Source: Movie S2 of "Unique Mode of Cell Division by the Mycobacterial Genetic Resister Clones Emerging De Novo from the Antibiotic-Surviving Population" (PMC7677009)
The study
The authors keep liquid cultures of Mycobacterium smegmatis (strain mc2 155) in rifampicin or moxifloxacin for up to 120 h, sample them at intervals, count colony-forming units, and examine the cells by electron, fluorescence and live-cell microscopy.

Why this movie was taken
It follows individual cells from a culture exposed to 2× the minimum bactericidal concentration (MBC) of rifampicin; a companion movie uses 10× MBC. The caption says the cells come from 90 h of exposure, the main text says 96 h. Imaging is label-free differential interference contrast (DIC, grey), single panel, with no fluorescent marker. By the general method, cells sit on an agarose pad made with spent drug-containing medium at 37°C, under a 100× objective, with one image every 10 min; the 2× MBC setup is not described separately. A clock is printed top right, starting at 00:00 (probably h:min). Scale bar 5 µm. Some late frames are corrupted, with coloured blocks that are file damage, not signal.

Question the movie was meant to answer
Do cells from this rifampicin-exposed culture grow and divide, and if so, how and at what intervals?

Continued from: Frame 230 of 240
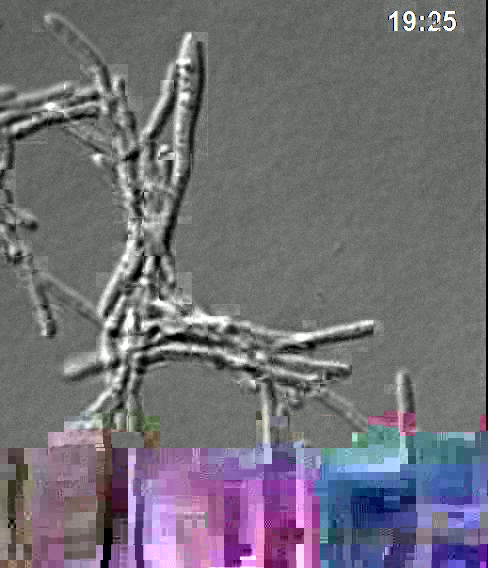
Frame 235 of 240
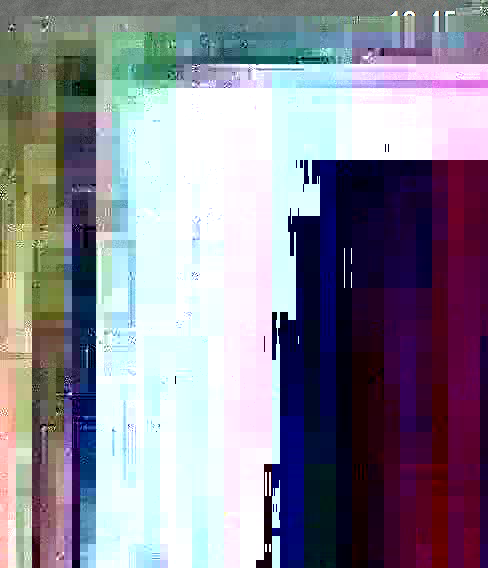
The family's state can no longer be read: file damage covers every cell in this frame, so neither growth, division nor lysis can be judged after 19:25. The loss of all cell outlines is not evidence of death.

The last usable view therefore has to stand as the endpoint. There, the survivor's descendants form intact, crowded bundles, with free tips probably still extending. Their earlier history shows growth mainly near the poles and repeated, often unequal separations, at intervals from about 2.5 to 6 h, with sisters out of step. The thick arm's stall and the outermost granular-branch cell's latest division remain unresolved. Sustained proliferation argues against a brief burst from stored mRNA or protein, but the movie cannot distinguish a rifampicin-resistant RpoB from reduced effective drug exposure.

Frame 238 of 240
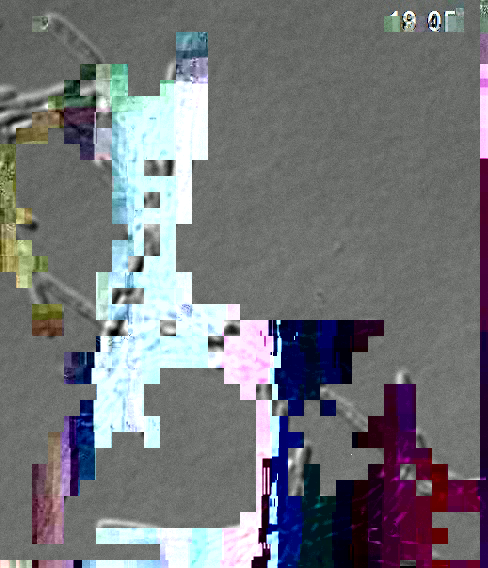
The family cannot be followed any further, because this partial view adds no datable information. Wherever intact blocks return in the upper part of the field, they repeat the 19:25 view exactly, so the rods with continuous edges and the free tip seen there are the same cells at the same moment. They say nothing about growth, division or survival after 19:25. Rods reappearing in the lower part, where the previous views were damaged, cannot be dated.

The sharp V at the family's edge is not a snapping division: it is the place where this family's projecting rod lies against a rod of the neighbouring group, as in the last readable views. Two growing families are therefore in contact here, so cells at this border should be assigned to a founder with care. The central bundle, the thick arm and most of the granular branch remain hidden, so the arm's stall and that branch's last possible division stay unresolved.

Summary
A rifampicin-exposed *M. smegmatis* survivor resumes proliferation by lengthening mainly near its poles and separating suddenly, probably over finished septa, into V-shaped pairs. The single founder, about 9 µm long, grows during the first hour and folds at two sites at 02:21-02:41, giving three daughters. These lengthen, then divide out of step: the outer daughter by 05:45, the middle one by 06:05, and the granular one clearly only at 08:32-09:32. The granular branch's outermost line then divides after 2.5-4 h, so the delay was not inherited. New poles slide past one another, and the family becomes branched-looking bundles without clear evidence of true branching. Probable separations continue to about 18:00, with one possible at 18:45, and the last readable view, at 19:25, shows intact crowded cells. One arm widens, reaches about 14 µm without folding and stops extending soon after 17:00. Rifampicin blocks RNA polymerase, so growth this prolonged implies continued or renewed gene expression. Resistant RpoB, low uptake, drug inactivation (*M. smegmatis* has a rifampicin-resistance ADP-ribosyltransferase, Arr; PMC7882622) or weak drug on the pad could each allow it. So could non-genetic resistance: mycobacteria can grow in bulk-lethal rifampicin while raising *rpoB* expression (PMC7242378).

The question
Yes: this survivor and its descendants grow and divide. The movie shows that clearly for one founder (frames 1, 13, 44, 68, 98). It answers how and when only partly. Growth is chiefly near the poles (frames 61, 98); separation is sudden, often unequal, and the founder made three daughters almost at once (frame 44). Intervals are roughly 2.5-4.5 h in many cells, but 5-6 h in others (frames 68, 98, 124, 157, 190, 199). Folding is the main readout, yet *M. smegmatis* can also separate straight (PMC4999543), and one hinge showed its poles only about 4 h after it formed (frames 157, 194), so intervals are approximate. Other groups grow in from the field edges and touch this family, so late cell assignments are less certain, and nothing is readable after 19:25. With no septum marker or drug-free control, septation timing and normality remain uncertain, and one family cannot represent the culture.

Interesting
1. The founder separates at two sites within about 20 min, so septation may have continued under drug while separation lagged. The founder in the companion 10× MBC movie likewise folds at two sites within 10 min. I am fairly sure of the separations, less of the cause. Wag31-FtsZ reporters, a membrane dye and a nucleoid stain in cells sampled during exposure would show whether septa and genomes accumulate.

2. The thick arm becomes about twice as wide as its relatives from about 11:00, keeps a row of bodies, does not visibly divide, and stops lengthening soon after 17:00 while neighbours keep growing. It could have failed septation or wall control, or carry unequal damage or storage inclusions. I am fairly sure of the widening and the stall, not of the cause. Z-stacks, Nile red, DNA stain and a fluorescent D-amino acid would separate these.

3. The granular daughter takes about 6 h to divide clearly, but its outermost descendants take about 2.5-4 h. This suggests a temporary burden or delayed recovery, rather than a heritable slow state; a missed early division is possible, so my confidence is modest. Microfluidic tracking of many families with a ribosomal-promoter reporter, then *rpoB* sequencing and rifampicin MICs, could distinguish recovery from mutation.

